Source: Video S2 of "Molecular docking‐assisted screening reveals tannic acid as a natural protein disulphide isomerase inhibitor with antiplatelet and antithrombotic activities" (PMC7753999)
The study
The authors screen plant polyphenols by computer docking for compounds that bind protein disulphide isomerase, an enzyme involved in platelet activation, and test one of them, tannic acid, on human platelets and in mice.

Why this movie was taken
It belongs to the thrombosis test in living mice. Anaesthetised wild-type male C57BL/6 mice received tannic acid (5 mg/kg) or saline by intraperitoneal injection 30 min before a pulsed laser injured a cremaster muscle arteriole (30-50 µm in diameter). The paper does not say which treatment this file shows; from the file order it is probably the tannic acid mouse, but this is unsure. Single intravital microscopy view: grey is the tissue and vessel; green is DIOC6, a dye infused through the jugular vein to label platelets, shown where its signal is above background (colour bar 2396-10883). The printed clock runs from 0 to 4 min 40 s, about 0.7 s per frame; its zero relative to the laser pulse is not stated. Scale bar 10 µm.

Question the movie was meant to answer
How does the platelet signal at the injured vessel wall change in size, brightness and position over time?

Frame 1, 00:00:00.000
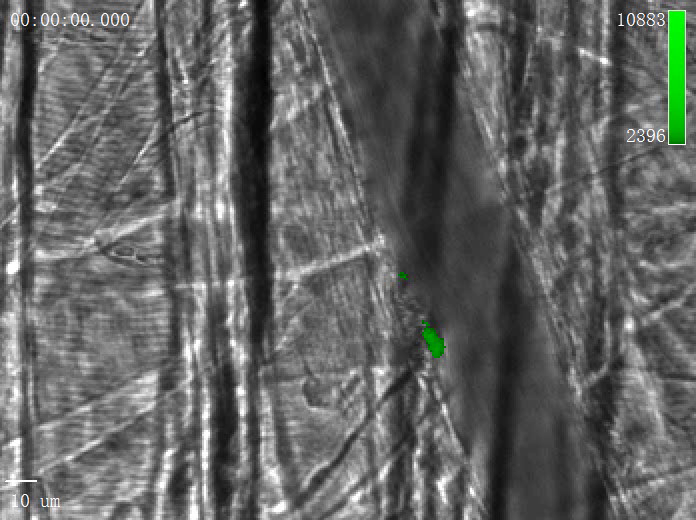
A small cluster of platelets is already attached to one wall of this cremaster arteriole, so the clock's zero probably falls just after the laser pulse. The DIOC6 signal forms a patch about 12 µm long, stretched along the wall and only about 5 µm deep into the lumen, with a separate speck about 25 µm away along the same wall. Its intensity is only just above the display threshold, so the layer of platelets is probably still thin, and most of the roughly 44 µm channel is free of above-threshold signal. Striated muscle and connective-tissue fibres surround the vessel.

In an intact arteriole, endothelium keeps passing platelets quiescent. In other laser-injury studies, damaged endothelium promotes thrombin generation; platelets adhere, release ADP and thromboxane, and bind one another through fibrinogen on activated αIIbβ3 integrin. Injured endothelium and bound platelets also secrete protein disulphide isomerase, which is needed for both platelet accumulation and fibrin formation; one substrate is vitronectin, which it reduces so that it can bind αIIbβ3 (PMC5321760).

Tannic acid, as a candidate inhibitor of this enzyme, should therefore limit thrombus growth or stability, though whether this mouse received it is uncertain. The patch is probably an early platelet aggregate, but DIOC6 also enters other cells, so a leukocyte or damaged endothelium could contribute. One frame cannot show whether it is growing.

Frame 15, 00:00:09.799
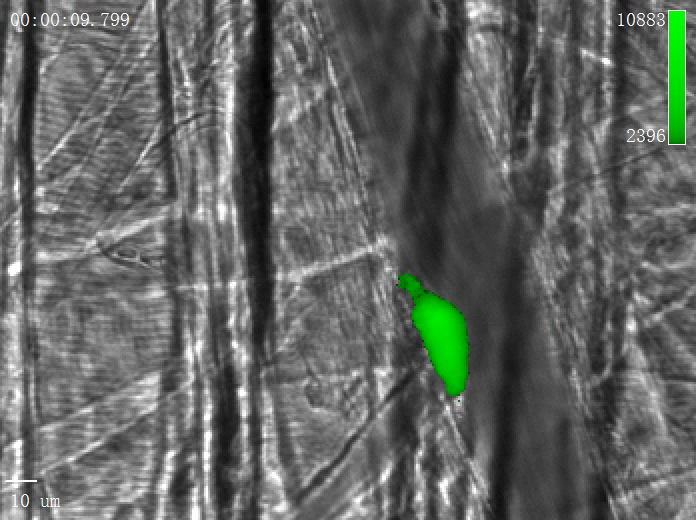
Platelets are now joining the injured wall faster than flow removes them, and the small cluster has become a thrombus within 10 s. The DIOC6-labelled aggregate first lengthens along the wall, then thickens and brightens, most clearly after about 3.5 s. Including its thin, dim narrow end it is now a little over 40 µm long, with a main body of about 30 µm, and it reaches about a third of the way across the lumen. Brightening along with widening suggests that platelets are stacking in depth as well as spreading, though out-of-focus light may enlarge the outline.

The mass is too large to be a single leukocyte, which strengthens the platelet reading. Signal at the nearby speck fades, returns and then joins the main mass, so a second attachment site has probably been incorporated.

Thrombin, ADP and thromboxane probably drive this recruitment, with activated αIIbβ3 linking newcomers through fibrinogen. If this mouse received tannic acid, the drug has not prevented initial accumulation; its effect on later growth or stability remains open.

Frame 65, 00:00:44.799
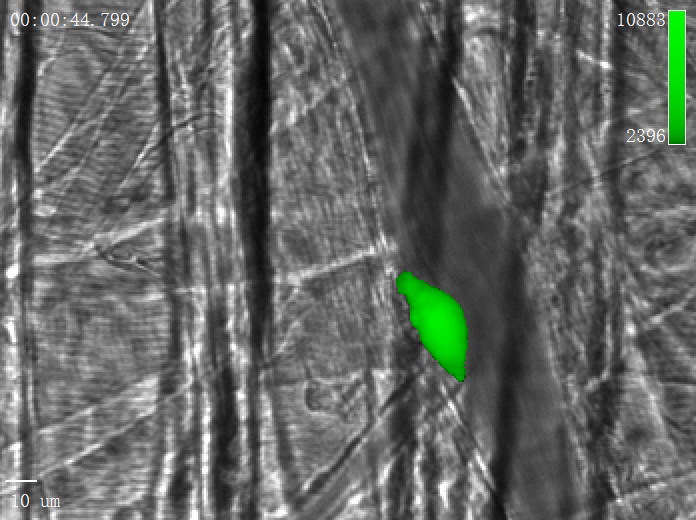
Platelet recruitment has stopped outpacing loss: the thrombus grows until roughly 20-30 s, when it extends about 19 µm into the lumen, then shrinks back to about its 10 s footprint. It stays anchored, and its narrow end has widened and brightened, so platelets probably consolidated there. The opposite end repeatedly draws out into a thin tail and retracts, finishing about 4 µm short of its 10 s limit. At about 13-14 s and again near 19 s, a small patch of signal lies just beyond that tip, separate from it, and is gone a frame or two later. Flow has probably pulled small clumps of loosely held platelets off this end, which is therefore probably downstream.

The arteriole is also constricting. Upstream of the thrombus both walls move inward, narrowing the lumen from about 43 to 36 µm while muscle fibres beside them stay put and sharp, so vessel smooth muscle is probably contracting after the injury. The thrombus still spans nearly half of the narrowed channel, and altered shear could contribute to the loss of platelets.

In other laser-injury work, a thrombin-activated core carries a looser shell maintained by ADP and thromboxane (PMC13004377). The interior has dimmed from its peak but is still brighter than at 10 s, which fits loss of an outer layer; contraction of the mass could also shrink the outline. Early shrinkage would suit weakened integrin bonding under tannic acid, yet needs a saline comparison.

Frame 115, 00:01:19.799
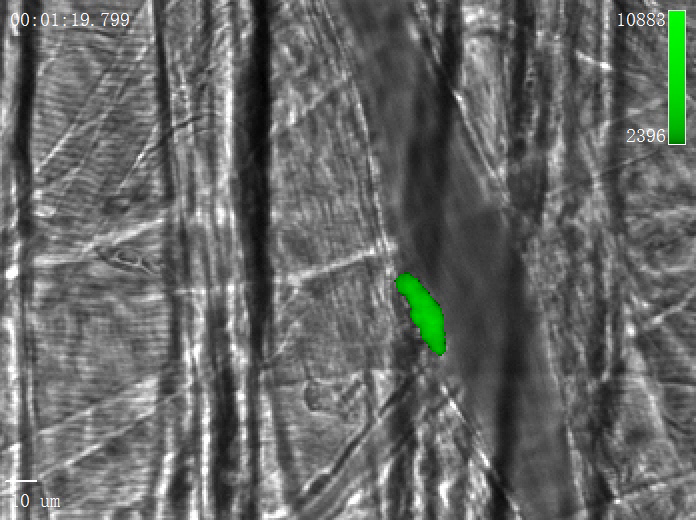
Platelet loss now clearly exceeds recruitment, and the thrombus shrinks to roughly half its area, from about 40 to 30 µm long and 15 to 9 µm deep. The lumen-facing side gives way first, mainly after about 50 s, with a ragged edge near the presumed downstream tip. That tip then pulls back sharply between about 68 and 74 s, including about 6 µm within 0.7 s at 70 s, when a thin tail disappears. The narrow end barely moves, so platelets there are probably held most firmly.

The DIOC6 signal also dims strongly in the body of the thrombus, so the mass has probably thinned in depth, whereas the narrow end keeps its brightness. Contraction alone should concentrate the dye, and uniform bleaching would dim both parts, so flow stripping weakly bonded platelets is the better explanation, though focus drift may contribute.

The arteriole keeps constricting until about 1 min and then nearly stops, leaving the upstream lumen about 33 µm wide. Faster or more disturbed flow past the thrombus could therefore be helping to strip it, but blood velocity cannot be read here.

Non-occlusive thrombi commonly grow fast, shrink and then stabilise without any drug (PMC13004377). This early regression would suit weakened integrin bonding or fibrin support under tannic acid, but does not identify the treatment.

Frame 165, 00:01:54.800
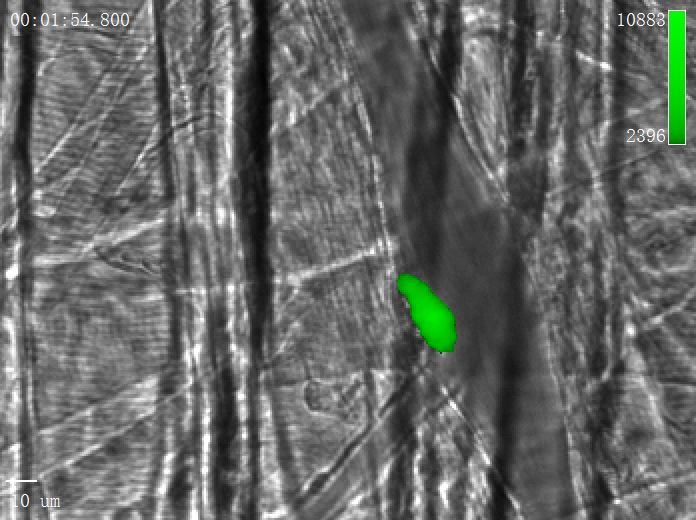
Platelet recruitment is again exceeding loss, so the thrombus partly regrows. At first it merely lengthens slightly, drawing out a thin tail at its presumed downstream tip at about 92-97 s. From then on that half swells into the lumen as the tail is absorbed or lost. Depth there rises from about 8-9 to 11 µm while overall length stays near 30 µm, and the DIOC6 signal brightens in the interior, so platelets are probably stacking again. The narrow end stays anchored and gains little.

New platelets probably settle where the mass shelters them from shear and ADP or thrombin lingers, bonding through activated αIIbβ3. Tail platelets folding back could contribute, as could focus drift, though the surrounding tissue looks equally sharp.

Rebrightening makes bleaching a poor explanation for the earlier dimming. It also qualifies my reading of early regression: the surface still captures platelets, so loss was not a one-way collapse, and the treatment remains unidentified.

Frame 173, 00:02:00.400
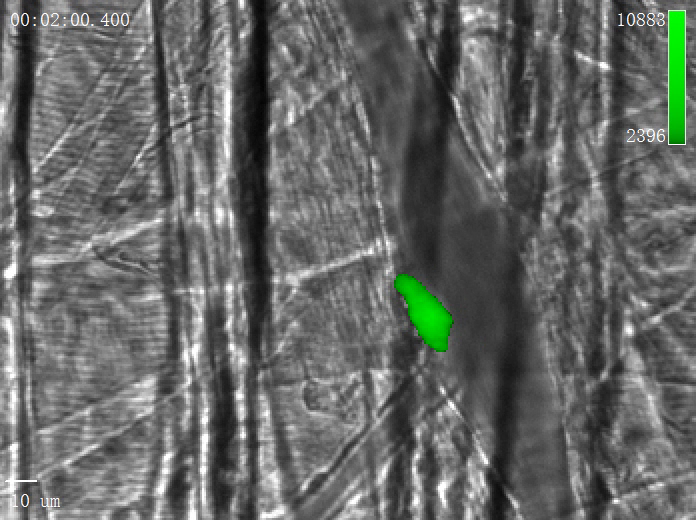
Platelet regrowth has stopped and slightly reversed, with loss now a little ahead of capture. Over these 5.6 s the thrombus keeps its length of about 30 µm and interior DIOC6 signal stays about as bright, but its outlined area falls by just under a tenth. The narrow end remains anchored; its slight displacement matches a shift of the surrounding muscle, so the aggregate has not slid along the wall.

The change is at the presumed downstream end. Its rounded, lumen-facing side tapers from about 2 s into the interval and is slightly hollowed by the end, leaving a blunt shoulder farther from the tip. The edge recedes by only 1-2 µm, roughly one platelet's width, so flow has probably stripped or bent back a few loosely bonded cells at the surface. No fragment is seen leaving, and a small tilt or contraction could look similar. This fits the newly added platelets being the least firmly held, but is too slight to suggest a treatment effect.

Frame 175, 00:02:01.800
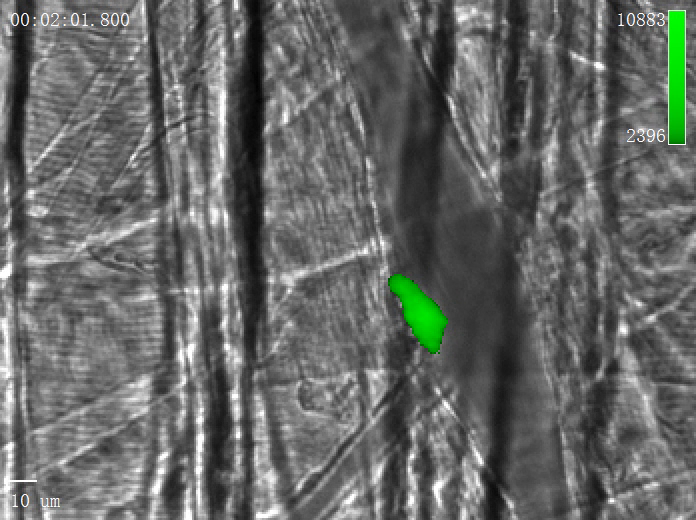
The thrombus is holding steady, with no clear net gain or loss of platelets over these 1.4 s. Its roughly 30 µm length, the blunt shoulder facing the lumen and the strong interior DIOC6 signal all persist. The presumed downstream tip reaches less than 1 µm farther, below one platelet's width. Flow may be drawing out loosely held platelets there, but so small a change does not establish growth.

The aggregate moves about 1.4 µm sideways, but the vessel wall and muscle on both sides shift together with it. The tissue has therefore moved as a whole, probably with breathing, muscle movement or stage drift, and the thrombus has not slid or detached. Its narrow end stays fixed relative to the wall, consistent with firm adhesion at the injury. This brief stability says nothing new about treatment.

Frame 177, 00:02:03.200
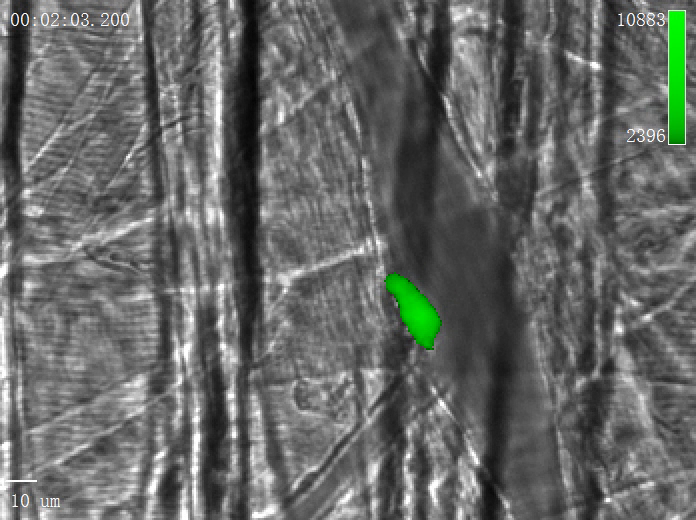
The thrombus loses a little more of its surface, with platelet loss slightly ahead of capture. Its outlined area falls by about 7% and its length from nearly 30 to about 28.5 µm, while its interior DIOC6 signal stays about as bright. The presumed downstream tip draws back by roughly 1 µm relative to the surrounding tissue, so its slight reach in the last interval did not last and was not growth. The lumen-facing shoulder recedes by about as much and becomes a little rounder. A few loosely bonded surface platelets have probably been stripped or have folded back under pulsing flow; a small tilt as the tissue moves would look the same.

The aggregate again moves sideways, by about 1.3 µm, but the vessel wall and muscle travel with it. Its narrow end stays in place against the wall, so adhesion at the injury is holding. A change this small does not point to a treatment effect.

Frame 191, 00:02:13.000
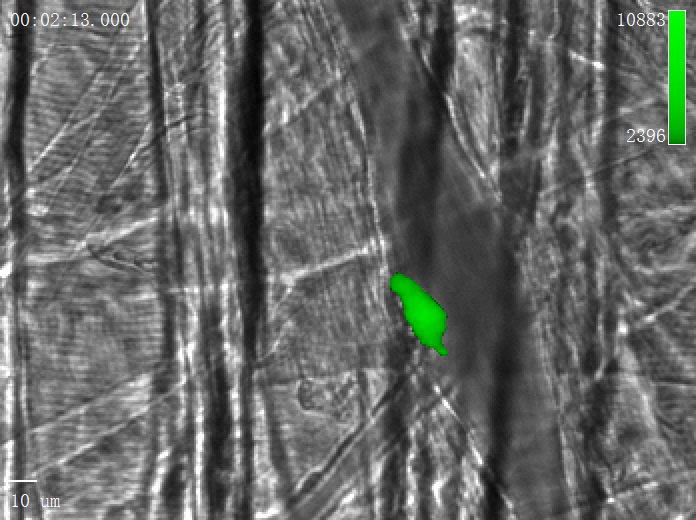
Platelet capture and loss are still nearly balanced, but the presumed downstream end is being remodelled. Its outer side is hollowed at about 2 min 7 s, then fills, so that the whole end is broad and rounded by about 2 min 11 s and the small area lost earlier is regained. In the last 0.7 s a thin tail appears, adding about 3-4 µm to the thrombus, or one or two platelets' length, and the corner beside it narrows. The narrow end moves only with the wall and muscle, which swing out by just over 1 µm and back, so adhesion at the injury is holding.

Flow is probably dragging loosely bonded surface platelets into the tail, while αIIbβ3–fibrinogen bonds still tether them. A newly caught platelet pair could look the same. The fuller end suggests slight platelet gain or rearrangement, with no clear change in DIOC6 brightness.

The repeated drawing-out of this one end supports its being downstream. Earlier tails retracted or were lost, so this one does not yet show lasting growth, nor does it identify the treatment.

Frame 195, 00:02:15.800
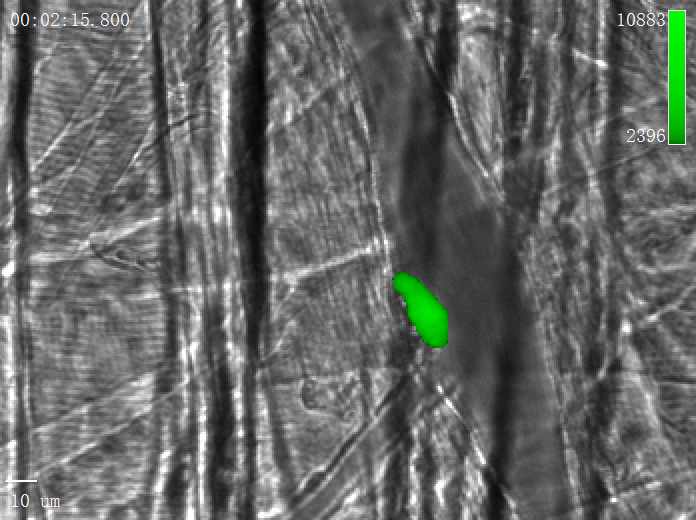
The thin tail of loosely held platelets does not last: it is gone within 0.7 s, and over the next 2 s the corner beside it fills in until the presumed downstream end is again broad and blunt. The tip pulls back by about 3 µm, and that end widens from roughly 6 to 9 µm. The area is only about 3% smaller than with the tail, so the thrombus changes shape with no clear net loss of platelets, and DIOC6 brightness in the interior is about the same.

The end has returned to much the shape it had just before the tail formed. Tethered platelets were therefore probably stretched out and swung back as pulsing flow eased, held by elastic αIIbβ3–fibrinogen links. The tail could instead have broken off while new platelets settled alongside; no fragment is seen leaving, but one could pass between frames 0.7 s apart.

The narrow end moves only with the wall and muscle, which shift by about 1 µm, so its adhesion holds. This remodelling does not identify the treatment.

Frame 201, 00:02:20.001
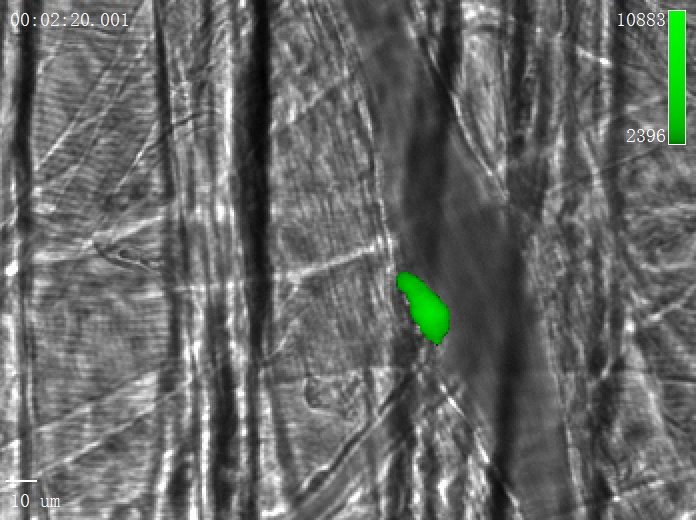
The thrombus loses its broad end again, so the filled-in corner was not a lasting gain of platelets. Within the first 0.7 s the presumed downstream end tapers to a short point and the area drops by about 7%; the point persists. Relative to the tissue, the lumen-facing corner recedes by roughly 3 µm and the tip by 1-2 µm, equal to a few platelets at most. The shoulder farther toward the anchored end keeps its depth, and interior DIOC6 signal stays about as bright.

Flow has probably stripped or bent back weakly tethered platelets at the exposed corner. Because no tail reappears as the corner goes, simple stretching explains this less well than the last change, though a slight tilt or tighter packing could look similar and no fragment is seen leaving.

The narrow end moves only with the wall and muscle, so adhesion at the injury holds. The loss is confined to the edge and does not identify the treatment.

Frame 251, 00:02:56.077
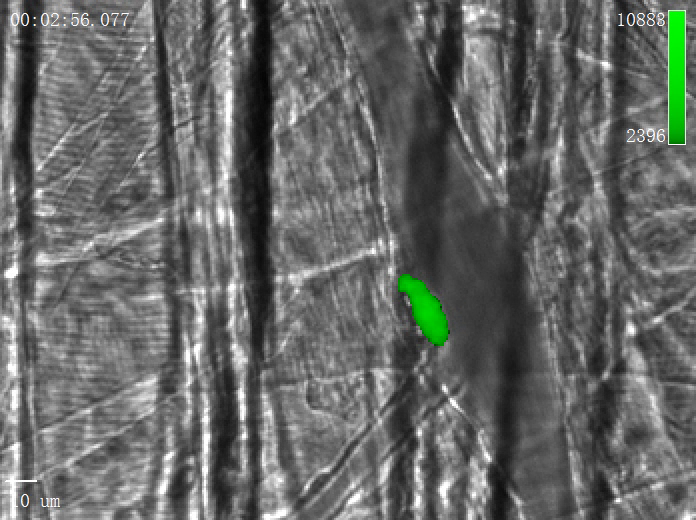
The thrombus is slimming into a more streamlined shape, with platelet loss slightly exceeding capture. The outline loses about a tenth of its area within the first 3 s, much of it in a single 0.7 s step as the side beside the presumed downstream tip hollows, then stays nearly constant. The lumen-facing shoulder flattens over the first 12 s, cutting depth by 1-2 µm, while length stays near 27 µm. By about 18 s the pointed, presumed downstream end has become rounded, and it stays so. This lasts longer than the earlier tails and corners, so a few platelets have probably settled there more firmly.

The body of the thrombus also dims clearly, its DIOC6 signal above threshold falling by about a third, although the narrow end does not dim. Platelets have therefore probably been lost from its depth as well as its edge; contraction should concentrate the dye instead. Flow probably shears weakly bonded platelets off the shoulder and carries some to the sheltered end, though I cannot follow individual cells.

Late on, the lumen-facing edge beside the narrow end also thins, leaving that end as a small knob. It moves only with the tissue, so adhesion holds. This second regression undoes the regrowth, but does not identify the treatment.

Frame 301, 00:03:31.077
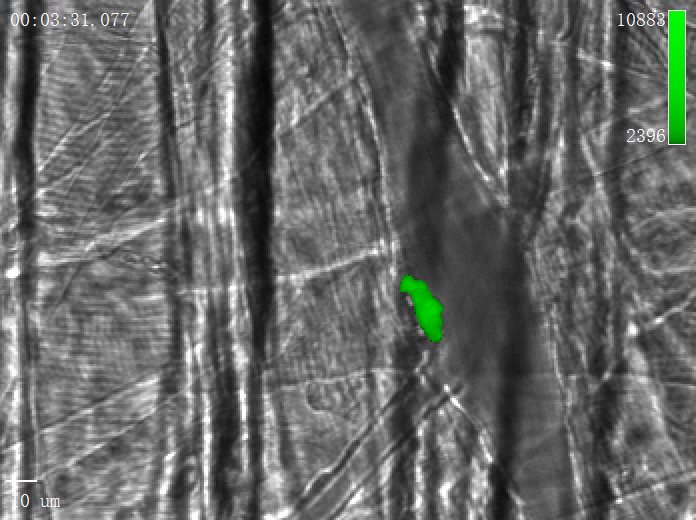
Platelet loss again exceeds capture, and it falls on the presumed downstream half. The lumen-facing side there is notched by about 5 s, leaving the rounded end as a knob, and the area drops by about a tenth over the next second or two. The knob then narrows between about 12 and 18 s and fluctuates without regaining its breadth. The thrombus finishes about 2 µm shorter, or one platelet's width, and about a fifth smaller in area. My suggestion that the platelets there had settled more firmly therefore looks wrong.

The notch leaves an angular shoulder near mid-length, where the interior DIOC6 signal is strongest. Platelets in the middle are probably deeper or better bonded, so they resist shear longer than those toward the tip. Contraction could also draw in the edge, but the body does not brighten. A small tilt remains possible, and no fragment is seen leaving.

The narrow end moves only with the tissue, so adhesion holds. This continues the second regression without identifying the treatment.

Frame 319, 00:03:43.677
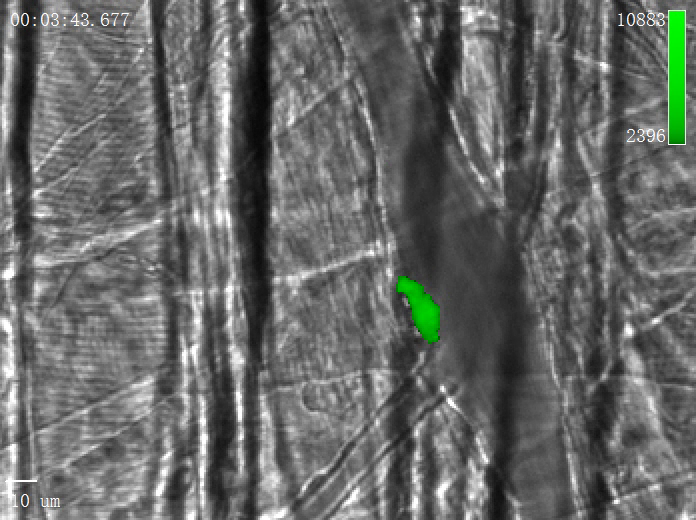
The thrombus has stopped regressing for now, with platelet capture and loss close to balance over these 12.6 s. It is about 25 µm long with an unchanged area, and its interior DIOC6 signal is about as bright or slightly dimmer. The angular mid-length shoulder has become a flatter lumen-facing side, as the edge toward the presumed downstream tip fills out by roughly 1 µm. Beside the narrow end, that edge is slightly hollowed. Each change is no more than one platelet's width, so loosely bonded surface cells have probably rearranged, or been lost at one place and caught at another; a small tilt would look similar.

At about 3 min 42 s, a speck of above-threshold signal lies along the same wall, roughly 36 µm beyond the narrow end. It lasts about 1.4 s, creeps about 1 µm toward the thrombus and is then gone. Similar specks flickered on that stretch of wall earlier, so platelets are probably still touching the wall briefly and rolling on, in the direction expected if the narrow end is upstream.

The narrow end moves only with the tissue, so adhesion holds. This pause shows that the second regression is intermittent, but does not identify the treatment.

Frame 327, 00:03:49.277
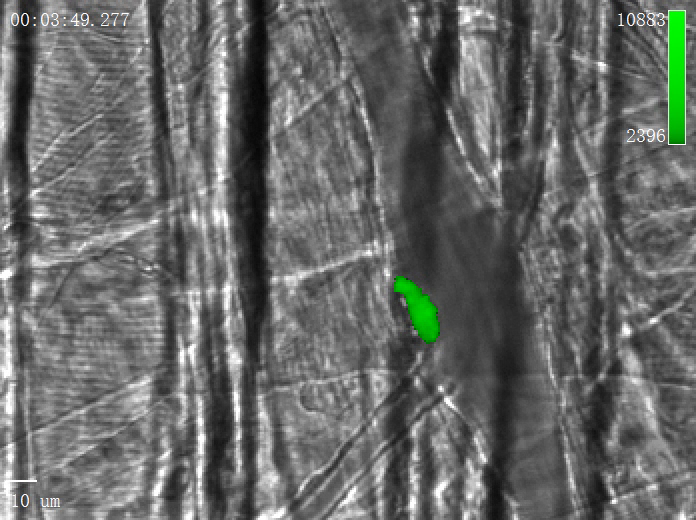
The thrombus stays in near-balance, with no clear net gain or loss of platelets over these 5.6 s. It remains about 25 µm long, and its interior DIOC6 signal is about as bright, so the pause in the second regression continues.

Only the surface contour alters: the slight hollow beside the narrow end is shallower, and the flat lumen-facing side and angular presumed downstream tip are now more smoothly rounded. Each edge differs by 1 µm or less, under one platelet's width. Loosely tethered surface platelets have probably settled or flexed under pulsing flow; a slight tilt would look the same, so this is not evidence of growth.

The narrow end shifts by just under 1 µm, mainly in the last 0.7 s, but the wall and muscle move with it, so adhesion at the injury holds. The distant speck does not reappear, consistent with a fleeting wall contact. None of this identifies the treatment.

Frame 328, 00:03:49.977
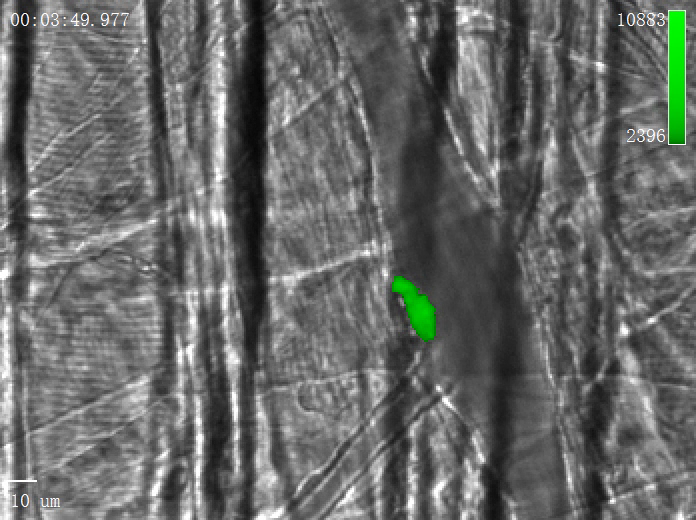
The thrombus shows at most a slight net loss of platelets over this 0.7 s. Its outlined area is about 5% smaller, little more than the usual scatter between neighbouring frames, and its interior DIOC6 signal is almost unchanged.

The surface contour differs: the hollow on the lumen-facing side beside the narrow end is clearer, and the presumed downstream tip is angular again and about 0.5 µm shorter, less than one platelet's width. The quick return of the earlier shape suggests that the smoother outline of the last note was not platelets settling firmly. Tethered surface cells are more probably flexing with the pulse, although slight tilt or signal flickering around the display threshold could do the same.

The whole aggregate moves sideways by about 0.6 µm, but the vessel wall and muscle, even far from the injury, move equally. The narrow end therefore remains anchored. Nothing here indicates clear renewed regression or identifies the treatment.

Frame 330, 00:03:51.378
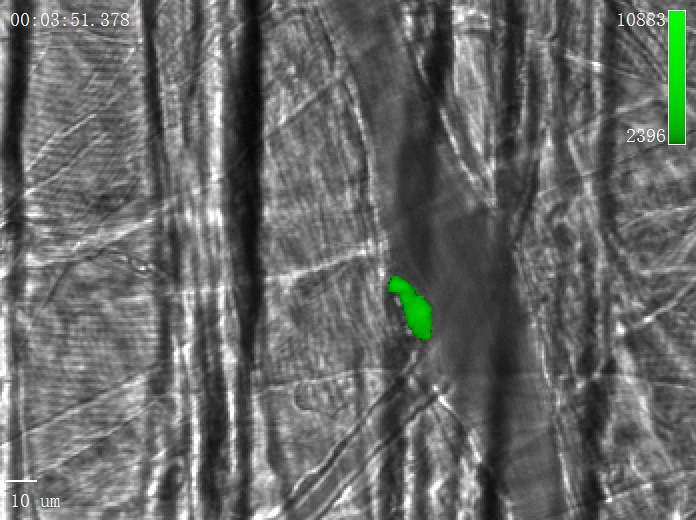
The thrombus shows no clear net gain or loss of platelets over these 1.4 s, so capture and loss stay close to balance. It keeps its length, its depth and the brightness of its interior DIOC6 signal. The hollow beside the narrow end and the angular, presumed downstream tip also persist. The lumen-facing edge differs only slightly, by well under one platelet's width, which is too little to separate surface cells flexing under flow from a small tilt or signal flickering at the display threshold.

The aggregate moves sideways by just over 1 µm, but the vessel wall and the muscle far from the injury move the same way by about the same amount. The tissue has therefore shifted as a whole, probably with breathing or muscle movement, and bonds at the narrow end still hold the platelets to the injured wall. The pause in the second regression continues, without identifying the treatment.

